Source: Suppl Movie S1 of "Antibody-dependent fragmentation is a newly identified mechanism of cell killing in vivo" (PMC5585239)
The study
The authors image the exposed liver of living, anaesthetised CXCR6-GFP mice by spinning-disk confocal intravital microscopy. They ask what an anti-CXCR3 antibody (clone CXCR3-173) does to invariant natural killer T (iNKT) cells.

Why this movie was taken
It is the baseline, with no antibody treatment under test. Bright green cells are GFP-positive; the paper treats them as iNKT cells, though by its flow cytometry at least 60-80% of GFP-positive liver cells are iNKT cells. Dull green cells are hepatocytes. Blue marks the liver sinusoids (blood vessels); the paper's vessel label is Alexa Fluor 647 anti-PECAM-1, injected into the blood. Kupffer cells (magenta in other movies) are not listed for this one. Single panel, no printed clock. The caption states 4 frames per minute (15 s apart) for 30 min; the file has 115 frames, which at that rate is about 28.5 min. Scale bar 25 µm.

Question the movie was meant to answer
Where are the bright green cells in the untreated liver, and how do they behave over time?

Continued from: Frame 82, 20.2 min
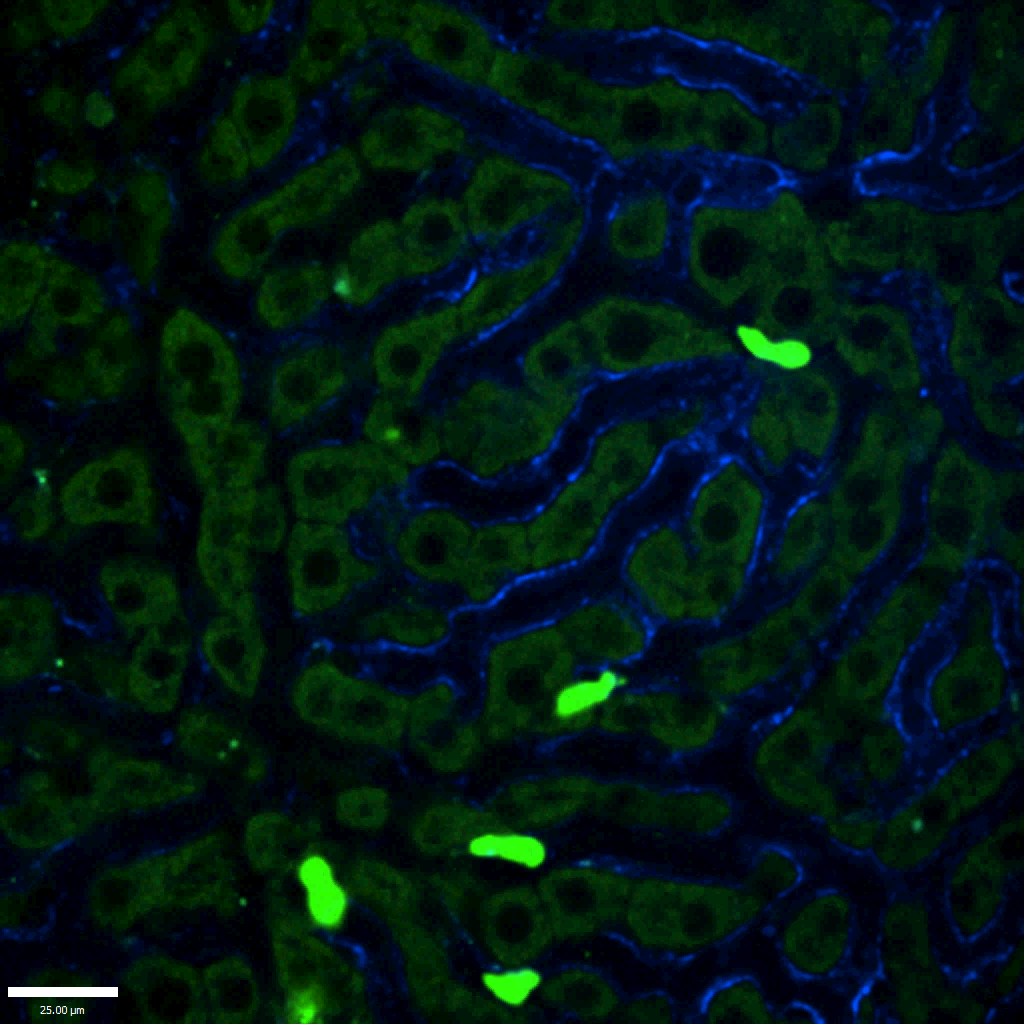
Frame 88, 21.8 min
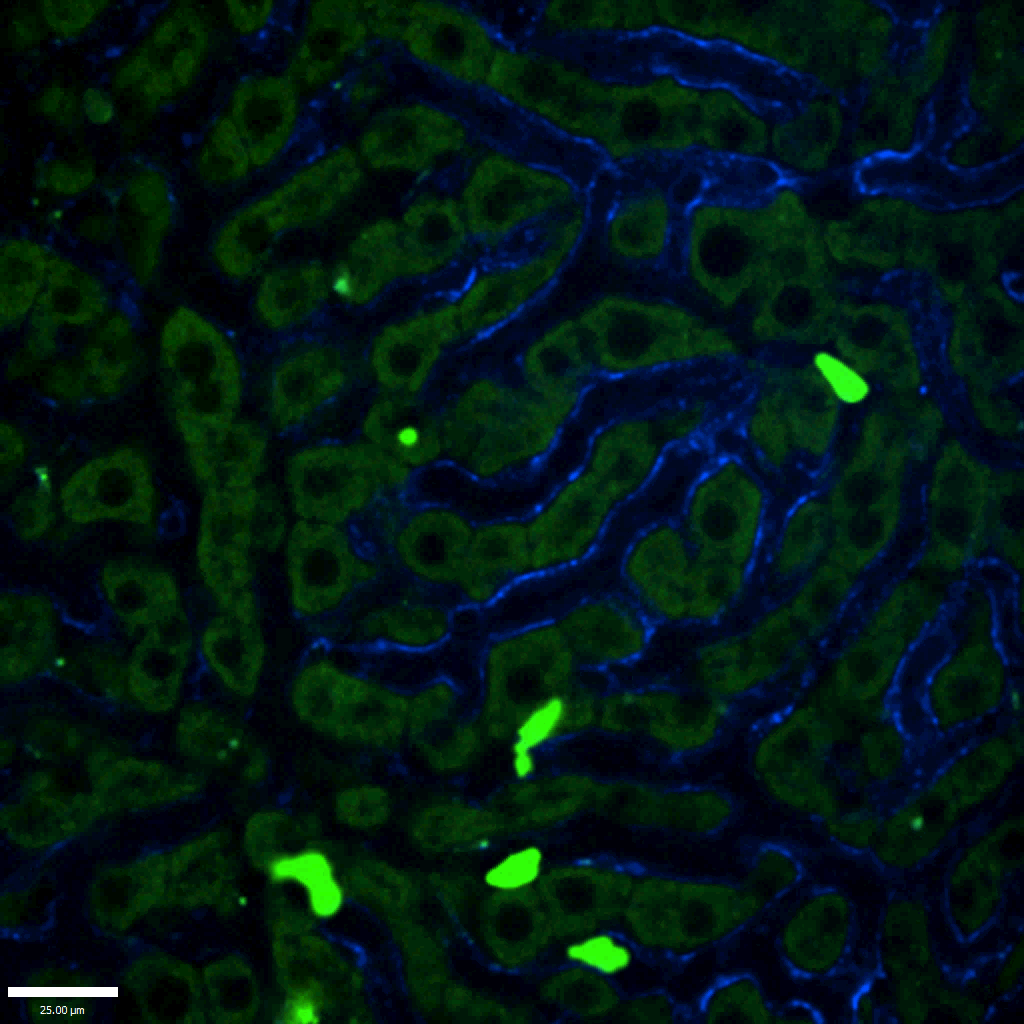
The GFP-bright patrollers are reversing as well as turning. The branch-probing cell, which I thought had committed, swings its front down at 20.5 min, hooks round, draws its old rear into the body by 21.0, then pushes a new tip back along a hepatocyte's face. Its path is long but it ends only about 5 µm from its start, so commitment to a branch can be brief.

The lower cell still stalls at the sinusoid mouth and now grows an arm about 9 µm long from its opposite end. Blocked advance probably lets a second front form.

The newest cell moves fastest, about 14 µm/min, supporting its arrival by crawling. The upper-right cell follows a bend between hepatocytes at about 11 µm/min, uncovering a dark lumen that supports an intravascular route. The middle cell absorbs its trailing knob, then sends out a narrow, beaded leading process at 21.5-21.8 min, perhaps squeezing into the next passage.

A speck amid the hepatocytes brightens into a 4-5 µm round profile, possibly another cell's tip rising into focus.

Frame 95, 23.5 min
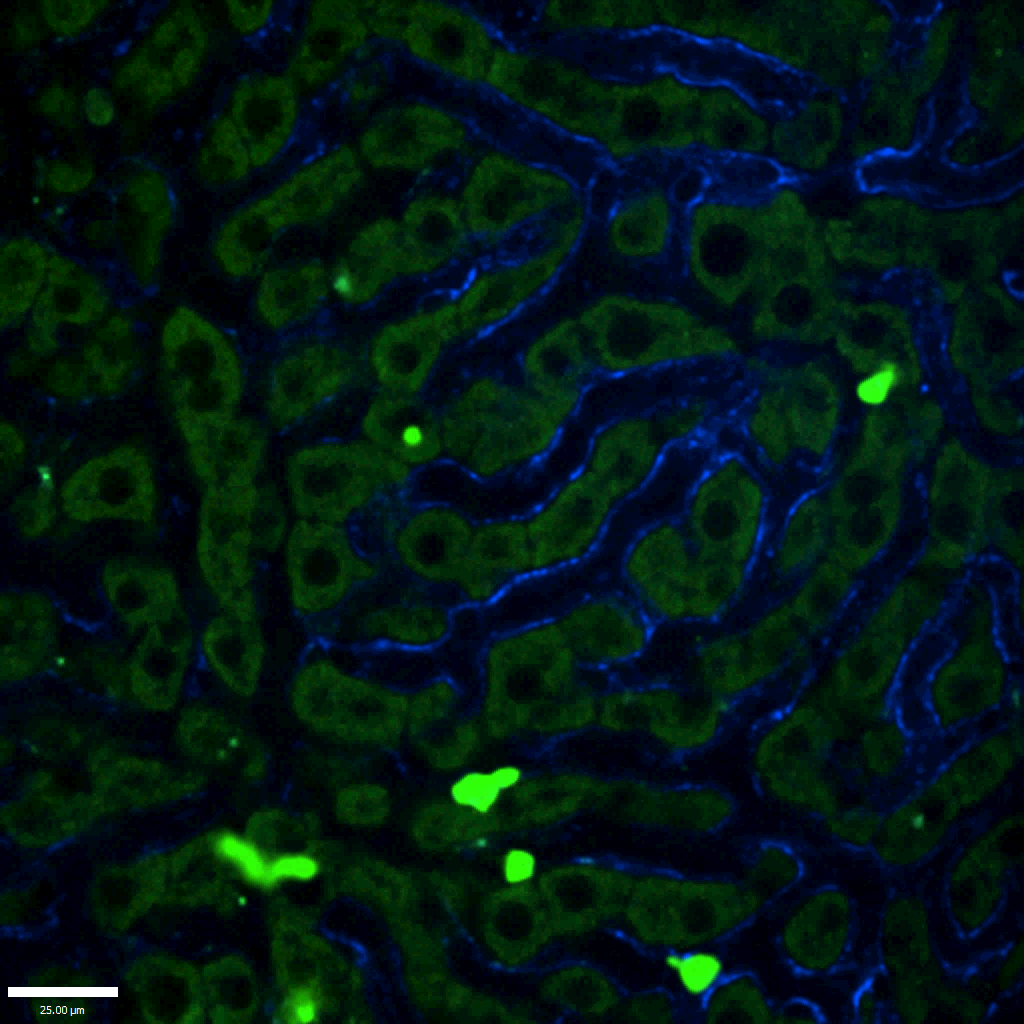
Competing fronts settle in two GFP-bright cells here, one by choosing a branch and one by backing out. The middle cell's beaded process did lead through a tight gap: its far bead swells by 22.0 min as the body drains through the neck, probably with the stiff nucleus forced through. On the far side it meets a T-shaped passage and is three-armed by 22.5; one arm takes over, the rear is pulled in and the other arm shortens to a tail (about 10 µm/min overall).

The lower cell ends its stall by reversing: it withdraws its swollen end from the sinusoid mouth and extends the opposite arm, becoming a bent cell about 24 µm long, which supports a blocked front yielding to a second.

The newest cell stays fastest, about 13 µm/min, reaching a PECAM-1-lined junction with a trailing knob. The upper-right cell slows, forks, then turns. The branch-probing cell shrinks nearly in place, probably slipping partly out of plane. The small round profile neither grows nor travels, weakening my rising-tip idea.

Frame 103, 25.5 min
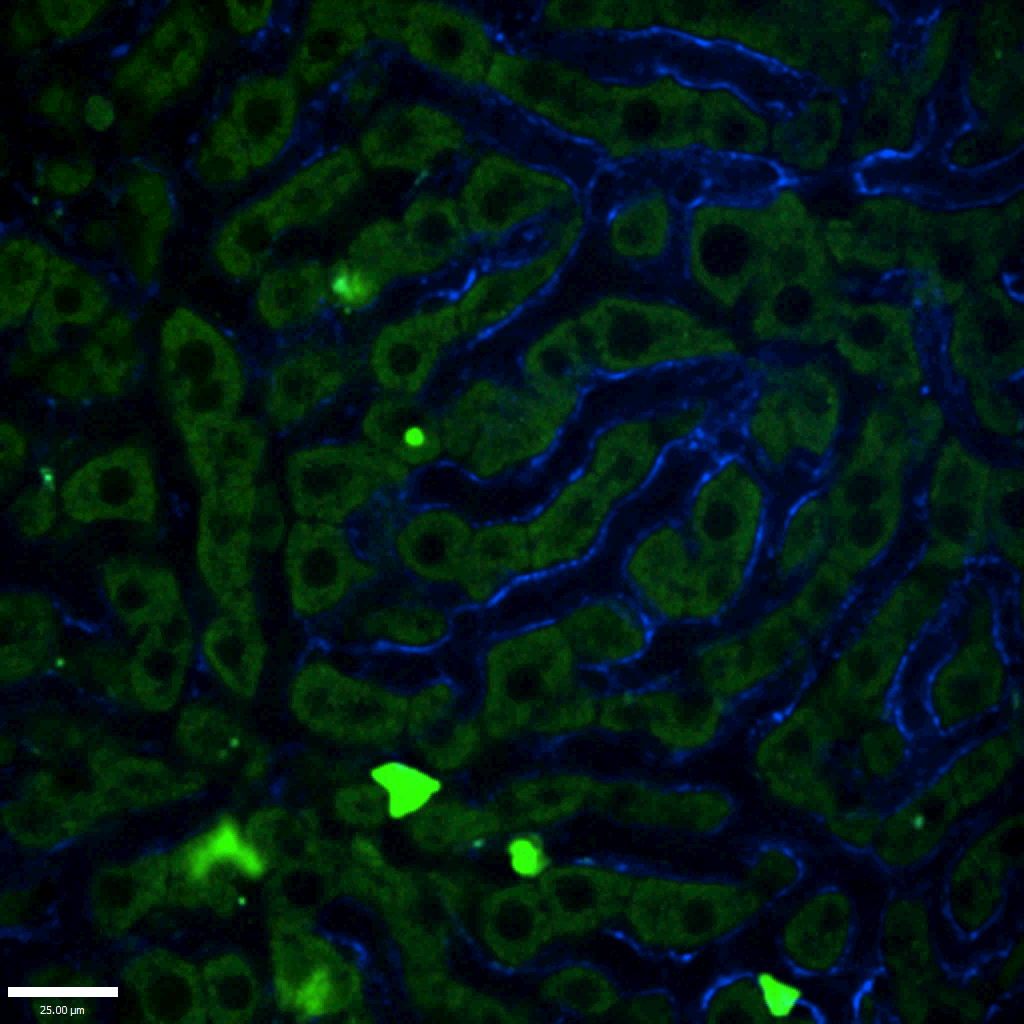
Crawling GFP-bright cells mostly leave, turn or change depth here, so the cells in view change without any sign of the population arresting. The middle cell first stretches to about 19 µm, anchored by its tail. Its leading end then broadens where passages diverge and the rear snaps in by 24.8 min, probably by myosin contraction. It advances about 18 µm (9 µm/min), then slows as a triangle with two leading corners, perhaps sampling branches.

The newest cell puts out short arms, elongates and curves around a hepatocyte over PECAM-1-lined endothelium at about 10 µm/min. The upper-right cell blurs as it moves toward the neighbouring labelled sinusoid. Its sharp profile is lost by 25.0 min, but a faint haze reaches that vessel's wall and then lies across its bend by 25.5. It is therefore probably still crawling, slightly out of focus.

The lower cell retracts its recent right arm by about 12 µm and grows another from its opposite end, so its reversal did not last; its blur suggests it is also tilting deeper. The branch-probing cell extends a short lobe, then shrinks with little travel. Haze brightening by an upper-left sinusoid may be another cell rising.

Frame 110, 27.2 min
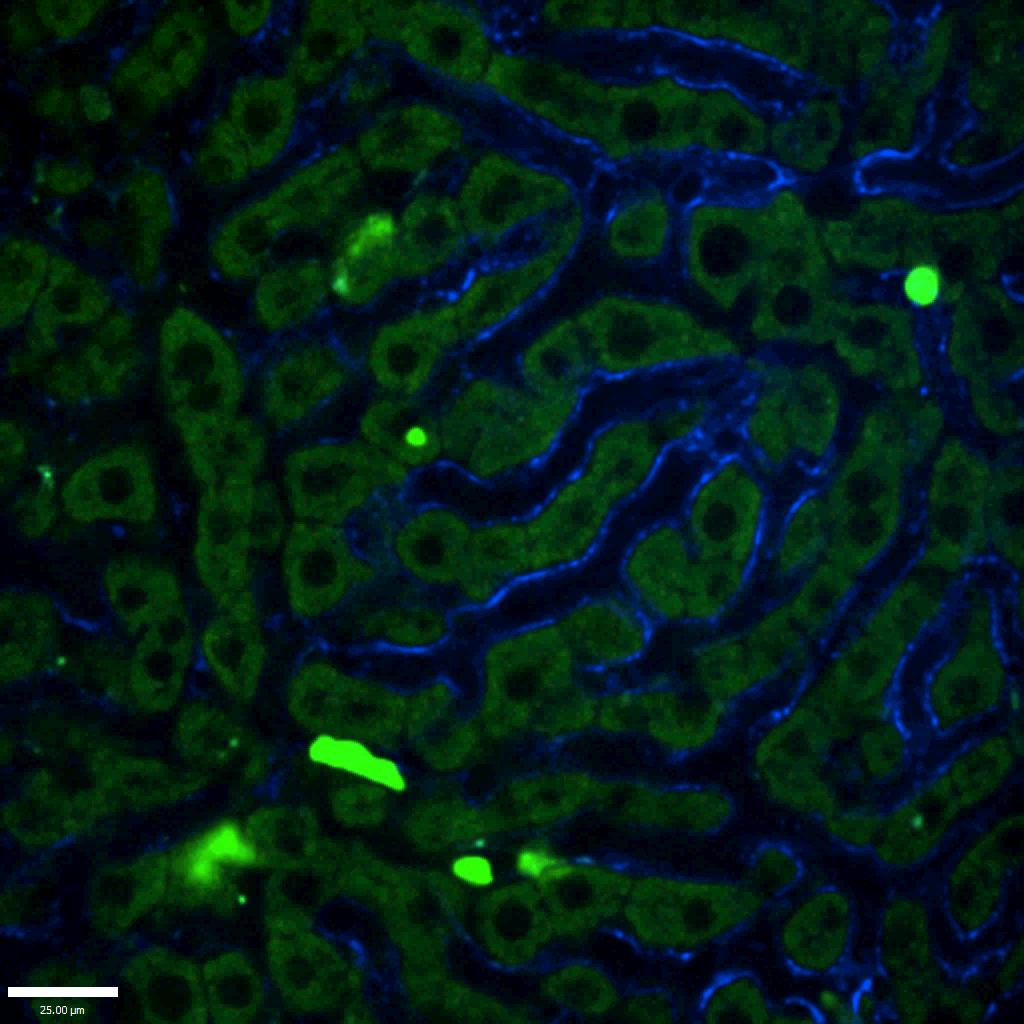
The middle GFP-bright cell decides between its two leading corners, and its losing arm collapses. It draws in its third corner, then both fronts lengthen around a hepatocyte into a bent cell almost 30 µm long. At 27.2 min the downward arm withdraws by about 12 µm within one frame, leaving a 23 µm rod, and the winning front jumps 5 µm in the same 15 s after advancing at only about 8 µm/min. Release of shared tension, with myosin contraction, would explain both.

A separate cell surfaces near that arm as specks at 26.0 min and fills out to about 9 µm. It crawls away at roughly 13 µm/min, toward the branch-probing cell, which blurs almost in place. The middle cell's area does not fall meanwhile, so this is not a piece shed from it.

A round profile surfaces at 26.0 min at the bend of the upper-right PECAM-1-labelled sinusoid, where the upper-right cell's haze had just arrived, and grows to about 9 µm with little travel. It is probably that cell coming back into focus, not an arrest from blood. The upper-left haze lengthens and brightens, supporting another rising cell. A hazy GFP source at the field's lower edge, fixed since at least 11 min, is gone by 25.8, so even a long-parked cell may leave. The newest cell slides along its curved vessel and almost vanishes, while the blurred lower cell reshapes but stays put.

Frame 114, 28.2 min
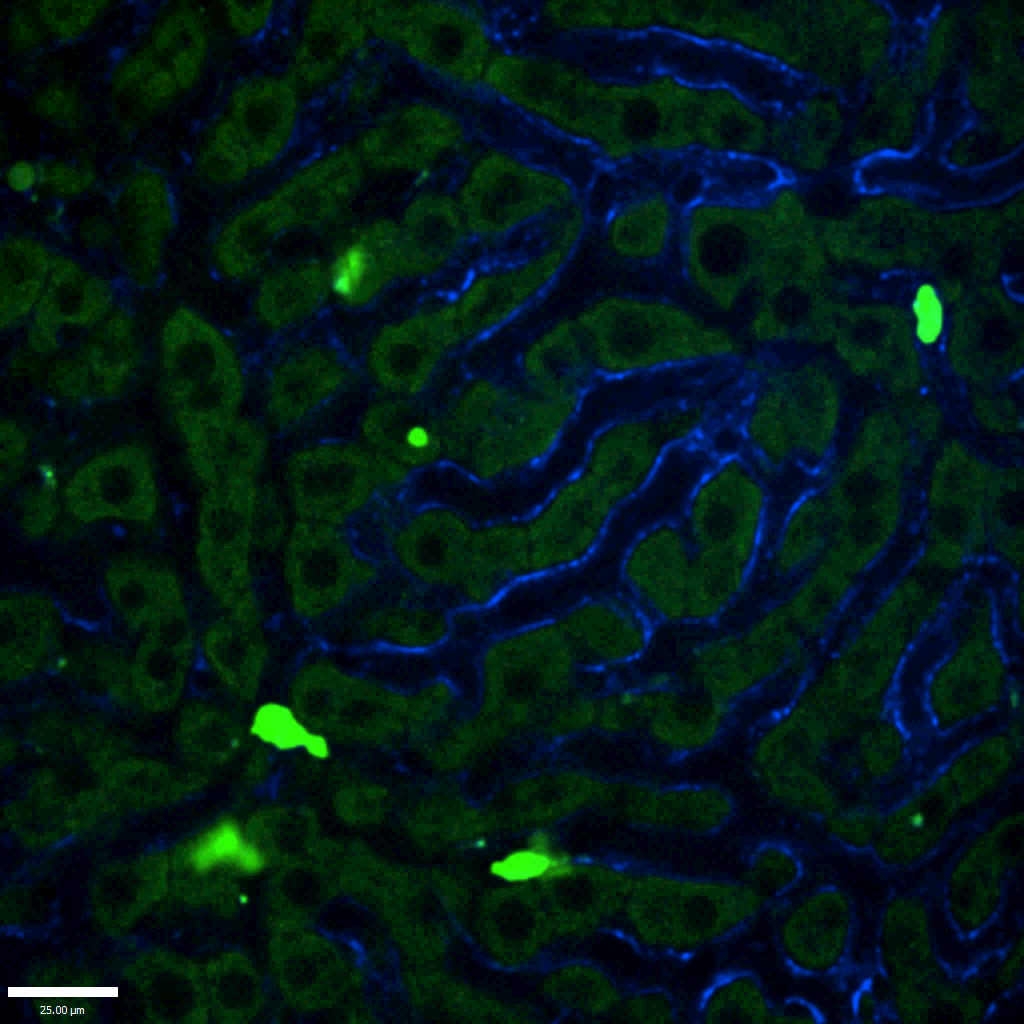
The round GFP-bright cell on the upper-right sinusoid starts to crawl, showing that a rounded cell is not necessarily an arrested one. It holds still until 27.5 min, pushes out a tapered front at 27.8, and by 28.2 is a 13-14 µm rod about 7 µm further along its PECAM-1-lined vessel. If it is the upper-right cell resurfaced, it went up to the vessel's bend, rounded up for about a minute and now heads back down the same vessel. It probably polarised its actin toward one end, though a tilted cell levelling into the plane would look similar.

The middle cell's front holds about 14 µm/min while its rear lags, stretching it to about 27 µm by 27.8. The tail then releases, shortening the cell to about 19 µm as the front broadens at a junction.

The surfaced cell advances about 11 µm and overlaps the blurred branch-probing cell from 28.0; contact remains unproven. The lower cell swaps arms in place. The upper-left haze shortens toward one end, so it may be crawling across focus rather than simply rising.

As the movie ends, the untreated cells still patrol, with pauses that can be temporary.

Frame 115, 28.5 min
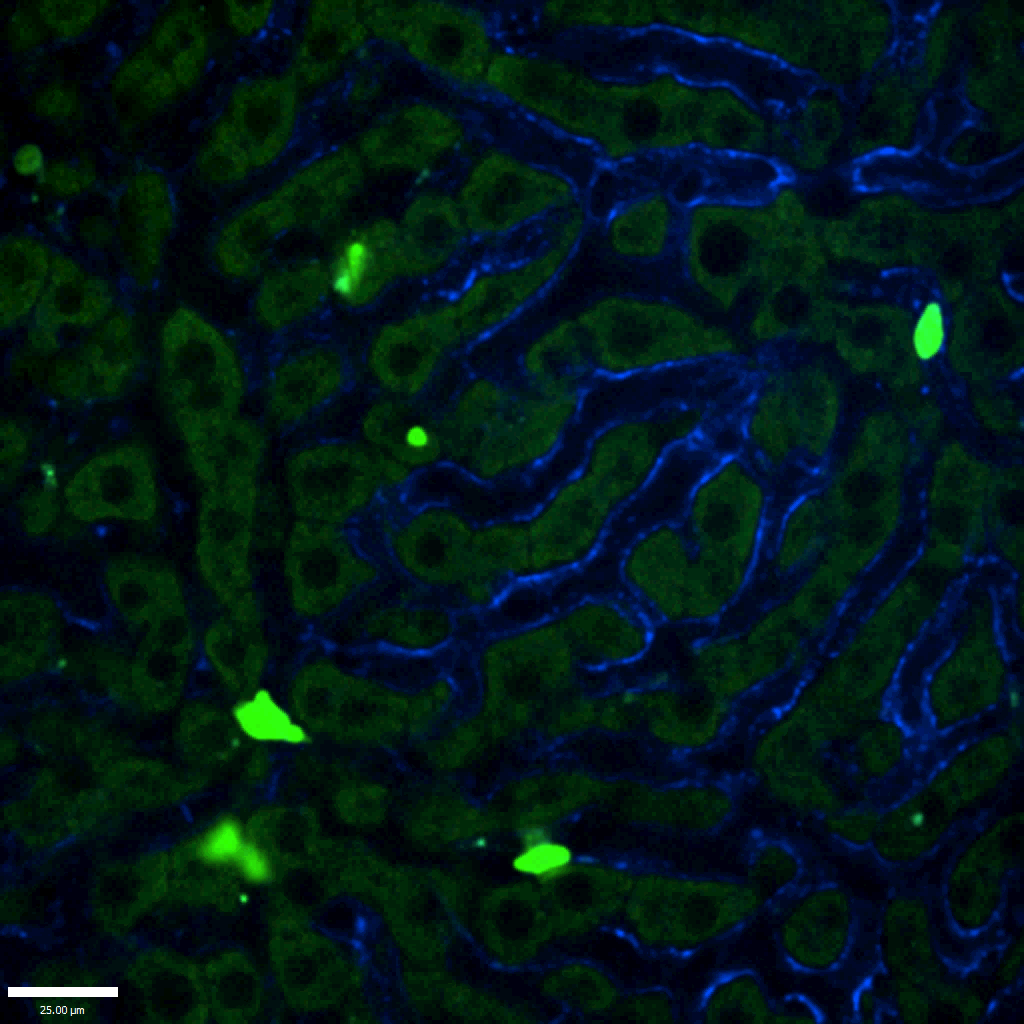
The GFP-bright cells are still patrolling in the last 15 s, and the upper-right cell gives the clearest proof. Both its ends shift about 4 µm the same way along its PECAM-1-labelled vessel while its length barely changes, so it really is crawling rather than only levelling into the plane.

The middle cell moves about 5 µm, its tail following the front, and raises a new corner toward the passage between hepatocytes. This is probably a second actin-driven front testing that branch. The surfaced cell also advances about 5 µm, across the blurred cell's profile, so their overlap does not stop it; they may lie at different depths.

The lower cell withdraws one arm and lengthens the opposite lobe with little net travel. The upper-left haze sharpens into a rod about 12 µm long, supporting another cell coming into focus. The small round profile stays fixed, so not every bright object is a patroller.

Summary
The liver's sinusoids act as a patrol network: slow blood runs through PECAM-1-lined channels between hepatocyte plates, and GFP-bright lymphocytes crawl along them. At 0 min few such cells are in plane, one stretched and one rounded. Both become active by 5 min. Others enter by 7.8 min, mostly from other depths, and patrol at about 5-14 µm/min with pauses; one bursts to 28 µm/min while turning near 12.2 min. A refocusing gap probably interrupts recording near 9.8 min.

The cells probably pull themselves along by pushing out actin-driven fronts and contracting their rears with myosin. At branches they often extend two fronts and withdraw one: the middle cell forks at 14.8 min and follows the sinusoid by 16.0, then squeezes through a tight gap at 21.5-22.5. The lower cell instead stalls and reverses. Some cells dip out of focus and return: the first crawler probably sinks near 6.5 min, passes under the middle sinusoid at 13 and resurfaces at 17.2, and the upper-right cell probably does so at 25-26 min. A round cell at 11.8-12.2 min probably rides the blood. At 28.5 min several cells still crawl, so I saw no lasting, population-wide arrest. The typical step, about 7 µm/min, is some three times that of cells measured the same way in the paper's anti-TCRβ arrest movie (about 2 µm/min).

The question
The movie answers this partly, but well on behaviour. The GFP-bright cells sit in or beside sinusoids, scattered through the tissue, and most crawl, turn and change shape independently; some pause or linger. Intravascular position is clearest when a cell occupies or uncovers a PECAM-1-lined lumen (10.8-12.0, 14.8-17.2 and 27.8-28.5 min). Movement is clearest at 10-13, 17-23 and 27-28.5 min. Trailing knobs and beads were drawn back in, and I saw no crawler shed a lasting fragment. Where PECAM-1 is faint, a single optical section cannot exclude tissue exit. GFP alone does not prove that each cell is an iNKT cell, flow direction is not visible, and one untreated field cannot show what anti-CXCR3 changes.

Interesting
1. The lower cell, if it is one cell throughout, shuttles back and forth within about 35 µm, while others cross much of the field. It could be held by a local cue, perhaps a Kupffer cell, or by blocked passages. The confinement is fairly certain, the cause unknown. Label Kupffer cells, block CD1d or CXCR6, and track in 3D.

2. At 21.5-22.5 min the middle cell becomes beaded and its body drains into the far bead. The nucleus may limit passage through tight gaps. I am moderately sure of the squeezing, but not of the nucleus's role. Image a nuclear label with a lumen dye, and perturb myosin II in lymphocytes.

3. Crawlers meet near 14.8 and 28 min without lasting arrest, so encounters may not act as stop signals. In the first pair the sharp cell carries on down the passage and the hazy one up, so they most likely passed at different depths. I am moderately sure of this, but unsure of contact in either meeting. Fast z-stacks with differently labelled cells would show whether they touch, pass or reverse.

